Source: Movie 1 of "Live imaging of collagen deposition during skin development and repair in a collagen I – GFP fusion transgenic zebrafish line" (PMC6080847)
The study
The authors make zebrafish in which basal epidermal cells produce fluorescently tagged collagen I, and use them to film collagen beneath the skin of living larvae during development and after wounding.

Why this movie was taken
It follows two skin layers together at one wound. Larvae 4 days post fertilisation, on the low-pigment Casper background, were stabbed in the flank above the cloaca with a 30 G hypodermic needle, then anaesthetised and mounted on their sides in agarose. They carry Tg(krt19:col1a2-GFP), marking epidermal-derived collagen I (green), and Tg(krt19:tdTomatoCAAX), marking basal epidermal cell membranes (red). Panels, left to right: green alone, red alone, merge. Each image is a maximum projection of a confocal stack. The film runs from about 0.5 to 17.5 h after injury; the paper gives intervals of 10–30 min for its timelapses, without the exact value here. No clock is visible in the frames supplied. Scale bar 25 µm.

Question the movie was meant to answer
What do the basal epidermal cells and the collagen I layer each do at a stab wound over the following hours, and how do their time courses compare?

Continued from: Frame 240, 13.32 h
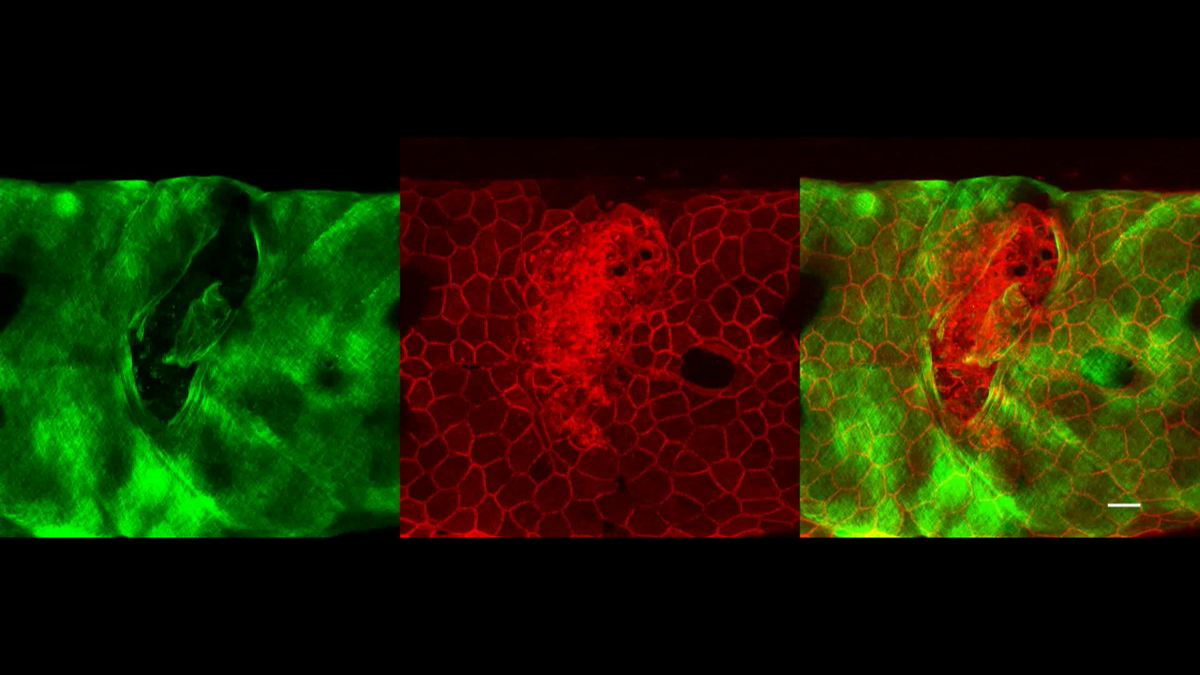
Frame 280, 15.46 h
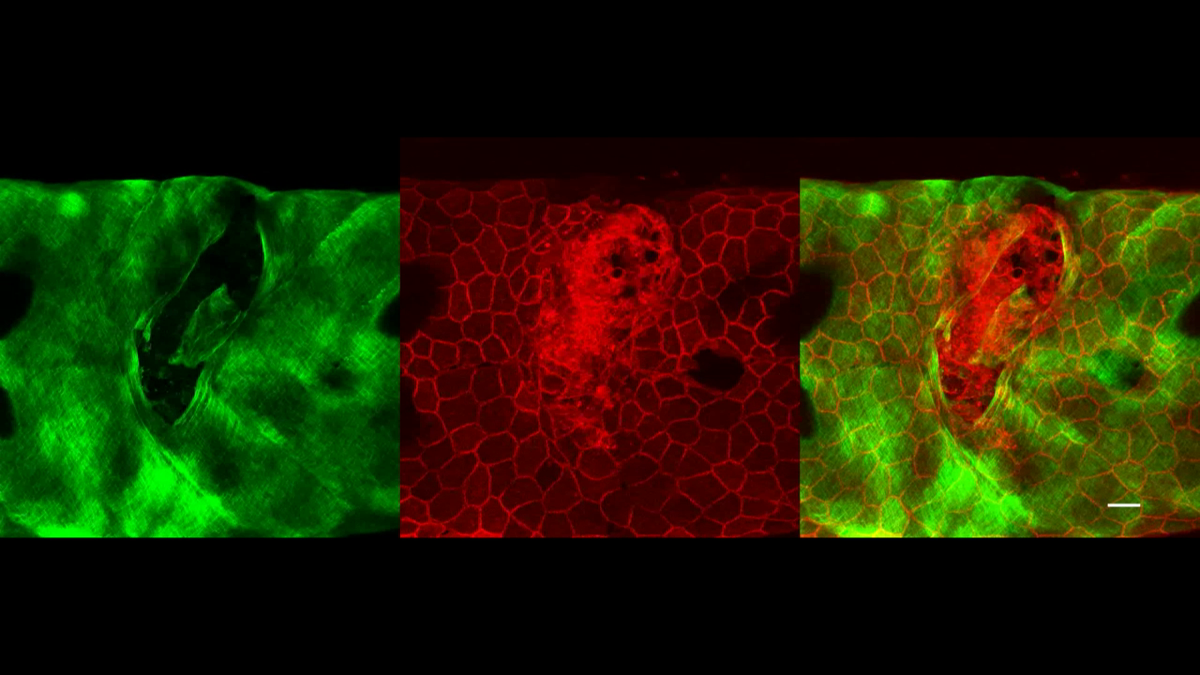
Basal epidermal cells continue to unpack the emergency cover, mainly along its anterior flank and ventral end. The speckled zone beside the dorsal lobe breaks up as outlined cells emerge between about 14 and 15.5 h, leaving a narrower dense core. Crowded cells are probably spreading and rejoining the sheet, though some membrane could have left the projected stack. In the lobe, membrane-poor spaces become more numerous from about 14.7 h, and one gains a clear tdTomato rim by 15.5 h. That rim favours vacuoles or rounded cells there over bare gaps, but does not identify them.

Small cells between the core and the probable neuromast rearrange. The neuromast shrinks by about a tenth and gains a pointed anterior corner by 15.1 h, so local pull along that axis has probably returned while neighbouring epidermis closes in around it.

The collagen margins hold their spacing. The flap's rounded tip sharpens again, so its earlier rounding was reversible refolding rather than progressive slackening. No woven fibres bridge the tear.

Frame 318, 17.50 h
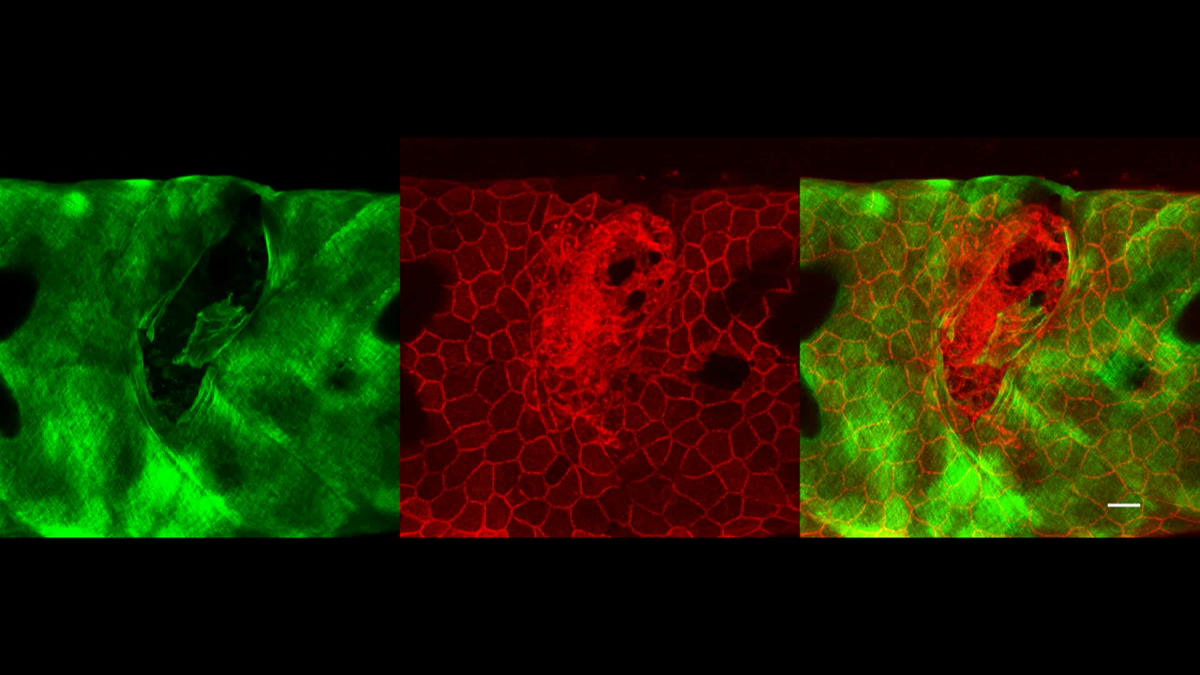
Basal epidermal cells are thinning their cover unevenly, and the collagen defect stays open to the end. In the dorsal lobe, several small membrane-poor spaces give way to one large one. It opens by 15.8 h, is partly crossed by membrane again at 16.1-16.2 h, widens to nearly 30 by 22 µm at about 17 h, then narrows somewhat. That size and reversibility argue against nuclei; a fluid-filled space, unlabelled cells or a transient gap remain possible. Both reporters are nearly absent there, as they are where skin at the field edges has left the stack, so a bulge out of the imaged depth could also contribute. The rest of the core becomes a looser, finer mesh, with polygonal cells along its anterior-dorsal flank, so unstacking is probably continuing but incomplete.

The collagen margins hold their spacing. As the space opens just dorsal to it, the flap's dorsal point draws down by roughly 10 µm between about 15.8 and 17 h, crumpling into a bright-edged crest. The shared timing suggests that moving or swelling tissue displaces both, though loss of tension in the flap could do the same. With no woven fibres bridging the opening at 17.5 h, matrix repair lags far behind epidermal cover, which was largely in place by half an hour.

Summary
Larval flank skin is repaired in two uncoupled steps: basal epidermal cells can move and rearrange, but their collagen I sheet cannot crawl and must be rebuilt or remodelled. At 0.5 h, tdTomato membranes are already packed over a roughly 180 µm collagen tear, and neighbouring cells are stretched toward it, so most covering movement probably preceded filming. Inward sliding continues until about 1.5 h: a second focus of converging cells travels some 20 µm over the collagen, and the densest crowding grows. The pull then eases. The focus loosens after about 1.9 h, and by about 2.3-3 h many surrounding cells are polygonal again. From 4.6 h the crowded cover thins from its edges into outlined cells, probably by unstacking and spreading. Its core persists, and membrane-poor spaces in its dorsal part change reversibly late on. A probable lateral-line neuromast, displaced toward the wound, widens as its neighbours relax and moves back over its pore in the collagen by about 7-11 h.

The collagen margins hold their spacing to within about 3 µm throughout. The torn flap retracts, refolds and crumples from about 16 h, and GFP puncta come and go, but no woven fibres bridge the opening by 17.5 h.

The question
Basal cells largely cover the wound within half an hour, keep gathering until about 1.5 h, then spend many hours relaxing and reorganising; the collagen I layer remains open throughout. The movie answers the comparison clearly, but each time course only partly. The 0.50 h frame shows dense membranes over collagen-free tissue; 3.02 and 6.88 h show neighbours regaining polygonal shape; 13.32 and 17.50 h show the core still disordered above an unbridged tear. The study's other film, at 3 days after injury, still shows an open collagen gap, so the lag is probably measured in days.

Initial closure was not filmed, membrane coverage does not prove a sealed barrier, and collagen repair lies beyond this film. Sparse new collagen could escape detection, so its lag is at least 17 h for visible fibres, not necessarily for synthesis.

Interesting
1. Cells on surrounding intact collagen become regular within hours, while those over the defect stay disordered. Missing matrix may delay recovery, although damaged tissue or prolonged crowding could too. Confidence: moderate. Test: compare epidermal-only wounds with matched collagen tears, using cell tracking and basement-membrane markers.

2. A membrane-free patch on the horizontal midline is probably a neuromast. It begins anterior to a pore about 5 µm wide in the collagen, like those that carry sensory axons to neuromasts in this line (PMC12848573), and its anterior edge moves back about 30 µm until the patch covers the pore. Wound traction may thus slide a sense organ away from its nerve entry, and relaxation return it. Confidence: moderate to high for identity, moderate for the displacement, since overlap by neighbouring cells also changes its outline. Test: a hair-cell or lateral-line nerve marker in the same wound, filmed from before injury.

3. Collagen-GFP puncta, some ring-like near 9 h, become less distinct by 11 h, without forming fibres. Cells may be engulfing old collagen, or carrying new collagen in secretory compartments. Confidence: low. Test: photoconvert tagged collagen before wounding to separate old from new, with macrophage, basal-cell and lysosome markers.

